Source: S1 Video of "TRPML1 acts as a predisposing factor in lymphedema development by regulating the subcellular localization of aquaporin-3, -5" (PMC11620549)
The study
The authors ask whether TRPML1, a calcium release channel of endosomes and lysosomes, has a role in lymphedema. They use a mouse tail model and cultured human lymphatic endothelial cells (HLECs), in which they activate or inhibit TRPML1 with drugs and examine the water channels AQP3 and AQP5 and the water permeability of the cells.

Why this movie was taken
It is the negative control (NC) of a set of five treatment movies; these HLECs received no TRPML1 drug. Living cells were pre-stained with calcein-AM (green), a dye that fluoresces inside cells and is used here as a readout of membrane water permeability. A hypotonic stimulus was applied almost simultaneously with the start of recording. Single panel, inverted fluorescence microscope, 400× magnification. The methods give one image per second for 7.5 min; the images were compiled into a 15-s video. No clock or scale bar is visible in the first and last frames.

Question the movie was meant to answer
How does calcein fluorescence in untreated HLECs behave over time under a hypotonic stimulus, in brightness and in location within the cells?

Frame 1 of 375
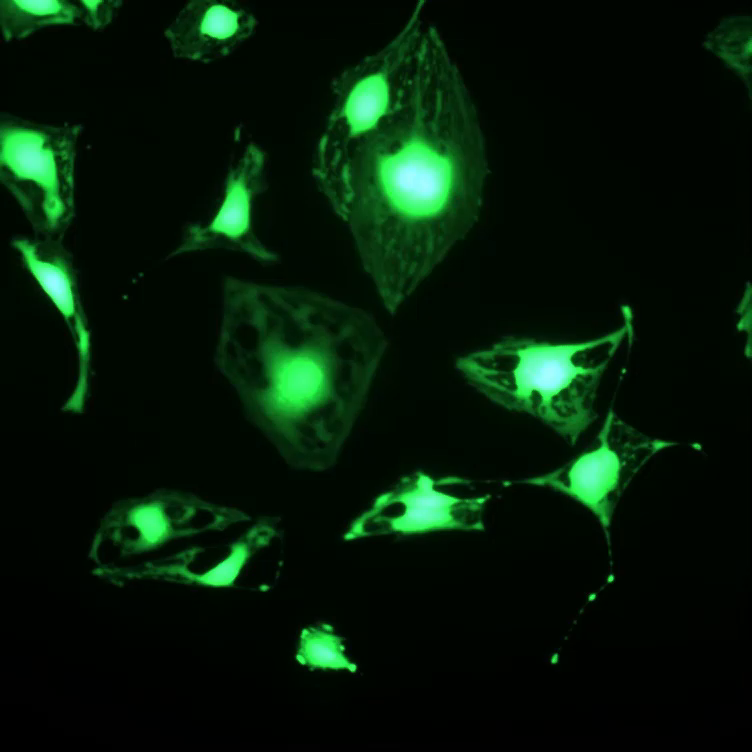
These lymphatic endothelial cells, which in the body line the vessels that drain tissue fluid, are alive and hold their dye as the hypotonic challenge begins. Esterases in the cytosol cleave calcein-AM into charged calcein, which stays in as long as the plasma membrane is intact; the filled cell bodies and fine processes show both conditions are met. When the medium is diluted, water enters through the lipid bilayer and through aquaporins such as AQP3 and AQP5. In other cells, swelling dilutes the proteins and salts that quench calcein, so brightness rises with volume (PMC10500071), until ion and osmolyte loss draws water back out. With no TRPML1 drug, this movie should show the response set by the cells' own channel activity.

The cells are sparse and spread, not a sealed monolayer, so water can enter around most of their surface. Calcein is brightest over the thick nuclear region and faint in the thin lamellae, mostly reflecting cell depth. The main calcein signal is saturated over nearly every nuclear region, even in the faint flat polygonal cell, so thin parts are the safer place to look for a rise. Dark gaps in the cytoplasm are probably dye-excluding vacuoles or very thin areas. Beaded threads trailing from some cells look like retraction fibres. Because stimulus and recording started almost together, this is close to baseline but not certainly before it.

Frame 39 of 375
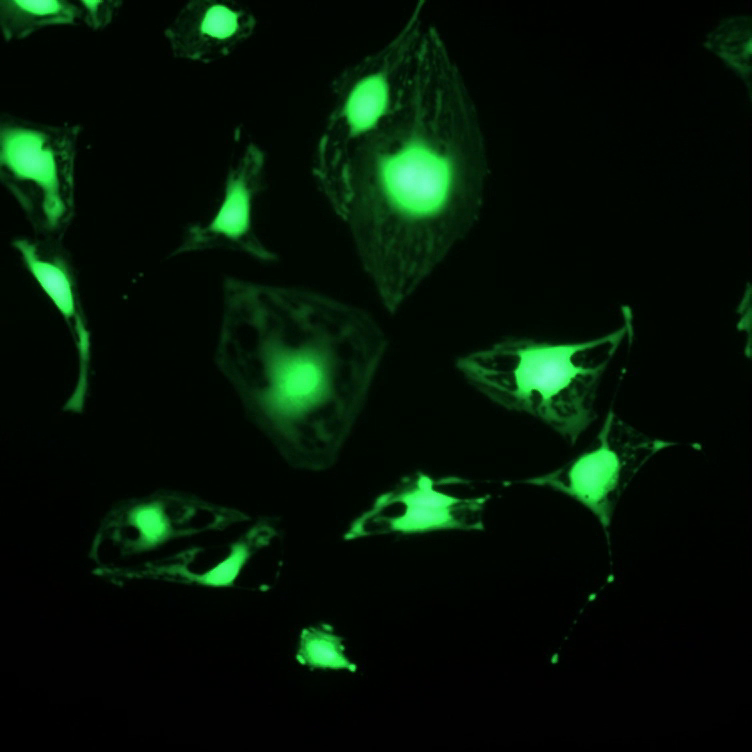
The cells keep their dye and shape through roughly the first three-quarters of a minute, if the video is evenly timed, while calcein dims steadily and everywhere at once. Lamellae and fine processes lose about a quarter of their signal. The nuclear regions lose about the same share, judged from a weaker, unsaturated bleed of calcein light into the camera's other channels. Footprints, fine processes and dark cytoplasmic gaps persist, and no blebs or ruptures appear, so the membranes remain grossly intact.

In the flat polygonal cell, the nuclear region seems to lose its crisp rim, but that rim was the edge of the saturated area, which shrinks as calcein fades. The unsaturated profile does not widen, so the change gives no sign of upward swelling.

Relief of quenching by swelling should brighten the cells, as hypotonic medium does in calcein-loaded astrocytes (PMC10500071), and no such rise is seen in thin regions or, through the bleed, in the centres. A brief one could be missed, because distinct images are about 3 s apart if the film spans the full 7.5 min. Dilution alone should hardly dim a widefield signal collected through the full cell depth, so bleaching or slow calcein loss probably contributes. Water entry cannot be read from this fade alone.

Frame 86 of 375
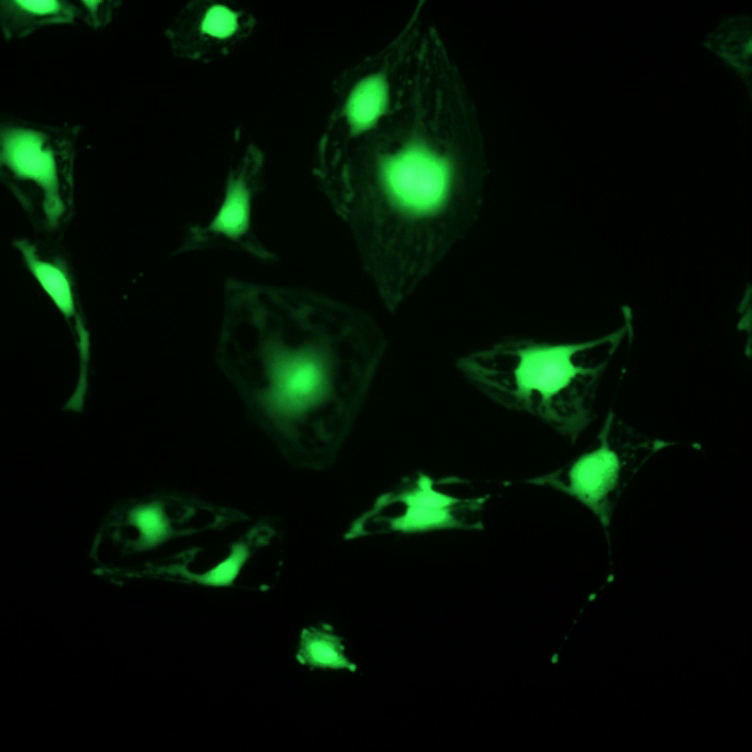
The cells continue to lose calcein fluorescence slowly and together, with the video now at about 1 min 40 s if evenly timed. Thin lamellae, fine processes and the beads on trailing threads are down to about half their starting signal, and the unsaturated bleed from the nuclear regions has fallen by about as much, without a step or rebound. Because cell parts of very different thickness share this fade, bleaching is a likely contributor, though slow dye efflux across the population would look similar. A sudden membrane failure would instead empty individual cells, and none does.

Calcein stays distributed as before, and the footprints, processes and dark gaps hold, so any swelling is not sideways. The nuclear regions of the polygonal and large spindle-shaped cells look softer at their rims because the saturated area is still shrinking; their unsaturated profiles keep nearly the same width and fine lamellar detail stays in focus, so neither rounding up nor focus drift is needed. In the star-shaped cell, fading reveals mottling over the nuclear region, probably dye-excluding organelles previously hidden by brightness. Neither swelling nor volume recovery can be established yet.

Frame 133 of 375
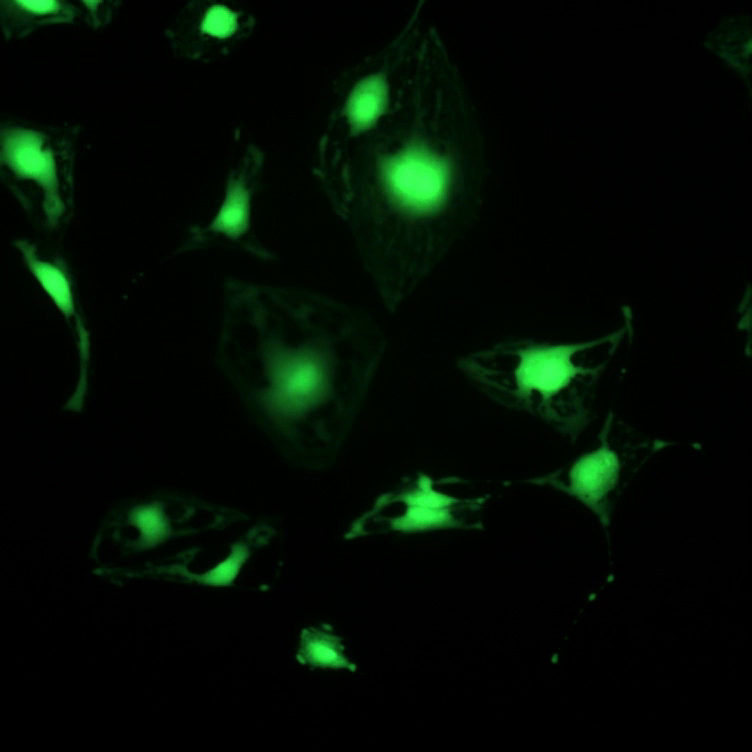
The cells continue to lose calcein signal gradually while keeping their spread form, now at about 2 min 40 s if the video is evenly timed. The fade runs steadily through the interval in nuclear regions and thin lamellae alike, with no rebound, which again favours bleaching or slow efflux over individual membranes failing. Calcein does not visibly move between compartments. Footprints, beaded threads and dark cytoplasmic gaps hold their places, so adhesions probably still restrain any sideways swelling.

As their brightest centres fade, some cells show more internal structure. The compact cell beside the star-shaped one now has a clearer dark seam across its bright body, already faintly present before; it may be a fold, or the boundary between two nuclear regions or two overlapping cells. The star-shaped cell's mottling is also easier to see. These details probably emerge from lost glare rather than new vacuoles. Volume recovery might by now be under way, but brightness alone cannot show it.

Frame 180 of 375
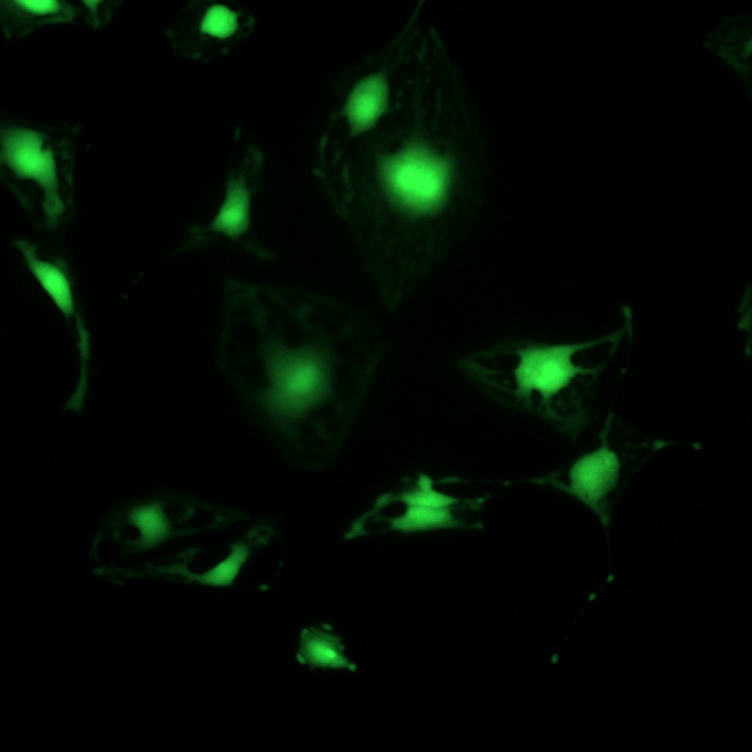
The cells keep losing calcein slowly and stay spread, now at about 3 min 35 s if the video is evenly timed. The faint polygonal cell, whose signal is well below saturation, dims alongside the bright ones, so a hidden rise in the saturated centres is unlikely to explain the trend. The steady, shared fade still fits bleaching or slow efflux, and the outlines and attached processes give no sign of lysis or sideways swelling.

In the triangular cell, the dimming body now reveals a rounder, brighter region, probably the nucleus. Calcein is small enough to pass through nuclear pores, and the cell is thickest there, so this need not mean that dye is moving into the nucleus. The brightest core of the large spindle-shaped cell also narrows, but its surrounding form holds, so this is more likely lost saturation than shrinkage. Regulatory volume decrease therefore remains possible but unshown.

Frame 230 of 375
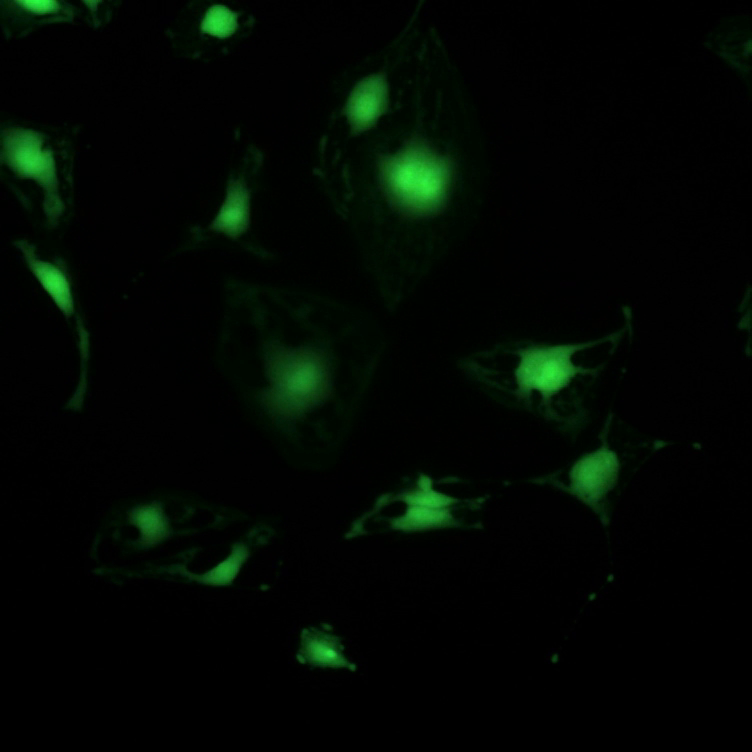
The cells go on losing calcein slowly and together, at about 4 min 35 s if the video is evenly timed, with no step, rebound or sideways swelling. The small beads on the star-shaped cell's trailing thread offer a test of the cause. With so much membrane for their volume, and little exchange with the cell body through a thin thread, they should empty early if dye were leaking out everywhere; yet they hold about a quarter of their starting signal, much as the broad lamellae and the thick nuclear regions do. A fade that ignores surface-to-volume ratio leans toward bleaching, although slow efflux remains possible.

As its glare fades, the large spindle-shaped cell shows two brighter lobes within its central mound. They could be two nuclei, a folded nucleus or uneven cell thickness. The weak unsaturated bleed of calcein light already had this two-lobed form at the start, so the lobes are not a product of dye relocation or division during the movie. Processes and dark cytoplasmic gaps also hold. Any fast osmotic swelling should be well past its onset by now, but this drug-free decline still does not reveal volume.

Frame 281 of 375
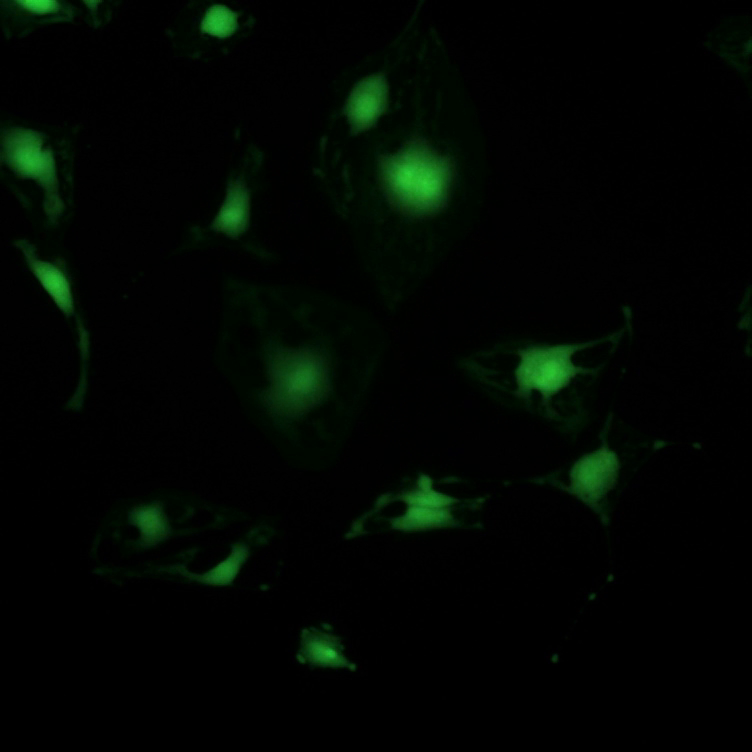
The cells change little over this minute, to about 5 min 35 s if the video is evenly timed: they stay intact and spread while calcein dims a little further. The large spindle-shaped cell keeps both lobes in its central mound as they fade together, so dye is not visibly moving from one to the other. The triangular cell and the faint polygonal cell also dim without changing shape, and the star-shaped cell's trailing beads still persist.

The dark gaps around the triangular cell's nuclear region keep their size and borders. If they are fluid-filled vacuoles, they are not visibly taking up the incoming water; if they are thin areas, the surrounding cytoplasm is not spreading into them. The cells could be holding a new volume or slowly shedding ions and water, but neither is shown. This drug-free fade is a background that the treated movies would need to exceed or differ from in timing.

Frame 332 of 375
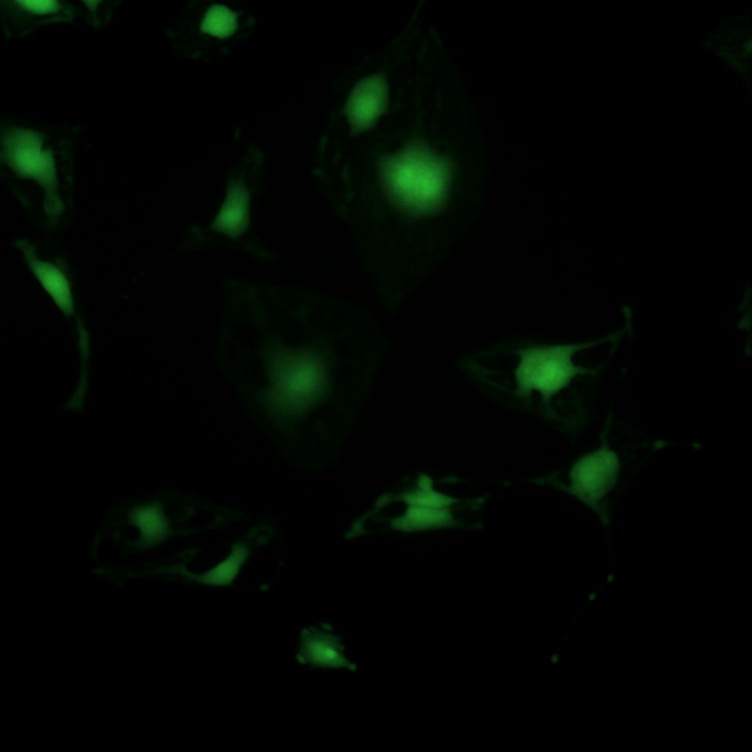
The cells remain intact and change little, to about 6 min 40 s if the video is evenly timed. Calcein dims slightly further in the large spindle-shaped cell, the triangular cell and the faint polygonal cell, and its location holds: the bilobed mound, nuclear regions and trailing beads stay where they were, so dye is neither gathering in nor clearing from any visible compartment.

The medium between cells does not brighten, but this cannot exclude efflux, because any released calcein would be diluted at once in the large bath. Fixed footprints and threads say little about volume either, since in other endothelial cells edges often move only slightly within minutes. Dye retention is the firmer sign that membranes withstood the hypotonic stimulus. With no late swelling, blebbing or rebound visible, water and ion fluxes may be near a new balance, though that is a guess, and bleaching could account for most of the remaining fade.

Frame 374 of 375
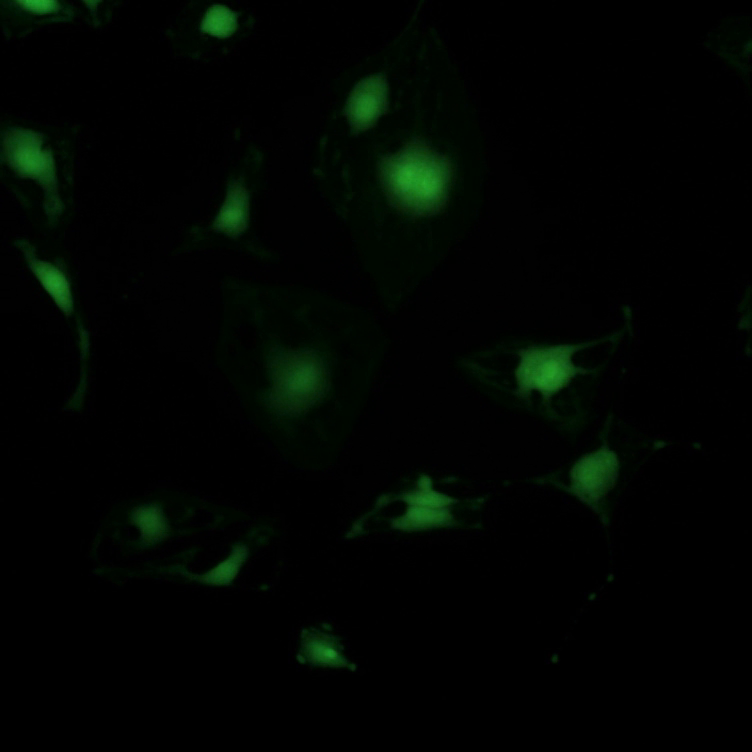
The cells end the recording, at about 7 min 30 s if evenly timed, intact and still spread, with only a further slight loss of calcein. The large spindle-shaped cell keeps its two central lobes, the triangular cell its dark gaps, and the star-shaped cell its beads.

Over the whole movie, then, untreated HLECs dim gradually and together, to roughly 15 to 20 per cent of their starting signal, while calcein stays where it began, brightest over the thick nuclear regions. None brightens visibly, bursts, or moves dye between compartments. The peripheral bright spots that the study's ML-SA1 movie shows, first appearing after about half a minute, never form here. The hypotonic stimulus was mild enough, or buffered well enough by membrane reserve and probably ion loss, for the membranes to survive it.

Water has probably entered through the bilayer and any aquaporins present, but this fade does not measure that flux. The drug-treated movies fade by half at about the same time, so the decline is largely independent of TRPML1 and probably mostly bleaching. Slow efflux is not excluded, since all share the hypotonic stimulus; an isotonic control under the same illumination would help. Any effect of TRPML1 drugs must be judged as a departure from this shared decline.

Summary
Spread lymphatic endothelial cells convert calcein-AM to charged calcein with cytosolic esterases and retain it behind intact plasma membranes. Hypotonic medium should drive water in through the lipid bilayer and any aquaporins present; in other cells, swelling brightens calcein by relieving quenching (PMC10500071), and ion and osmolyte loss then restores volume.

At the start, calcein is brightest over the thick nuclear regions, nearly all of them saturated. By about 1 min 40 s, if the video is evenly timed, lamellae, processes and beads are at about half their starting signal, and the weak unsaturated bleed of calcein light into other camera channels shows the nuclear regions falling alike. The cells keep fading through 3 min 35 s and 5 min 35 s, with smaller changes late. By about 7 min 30 s roughly 15 to 20 per cent remains; the thin lamellae are nearly invisible, while nuclear regions, processes and trailing beads can still be seen.

No cell visibly brightens, bursts, blebs or spreads sideways, so the membranes withstood the challenge. Bleaching probably contributes most of the fade, which runs at a similar pace in the drug-treated movies; slow efflux remains possible. Swelling and volume recovery are not shown.

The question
The movie largely answers it. Untreated HLECs lose calcein fluorescence gradually and together, without a visible rise or rebound, while its location stays essentially fixed: brightest over nuclear regions, weaker in lamellae and processes (frames 1, 86, 180, 281 and 374). The structures that appear later, such as the spindle-shaped cell's two lobes and the compact cell's seam, were there from the start and are uncovered as glare fades.

The description of brightness and location is therefore clear, but its meaning is not. A true pre-stimulus baseline is missing, distinct images are about 3 s apart if the film spans 7.5 min, so a brief early swelling could be missed, and bleaching cannot be fully separated from efflux or volume change. The movie does not measure water permeability and, alone, says nothing about TRPML1.

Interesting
1. The control never forms the peripheral bright spots of the ML-SA1 movie, where dozens appear from about half a minute, peak near one minute and mostly fade by three and a half. Local calcein-filled swellings of the membrane are a likely reading of those spots. I am confident of the difference between these two fields, but each is one field; repeats with a membrane label and an isotonic ML-SA1 control would test it.

2. The lamellae nearly vanish while the nuclear regions stay visible, yet both lose about the same fraction of their signal, as do the tiny beads. The lamellae simply start dimmer. A fade that ignores surface-to-volume ratio argues for bleaching over leakage. Confidence is moderate; varied illumination and blockers of organic anion transporters would separate these.

3. A beaded thread runs between the star-shaped cell and the compact cell throughout. It could be a retraction fibre or a cytoplasmic bridge. I am fairly sure of the thread, but not of continuity; bleaching calcein in one cell and watching its partner, with membrane and actin labels, would test that.

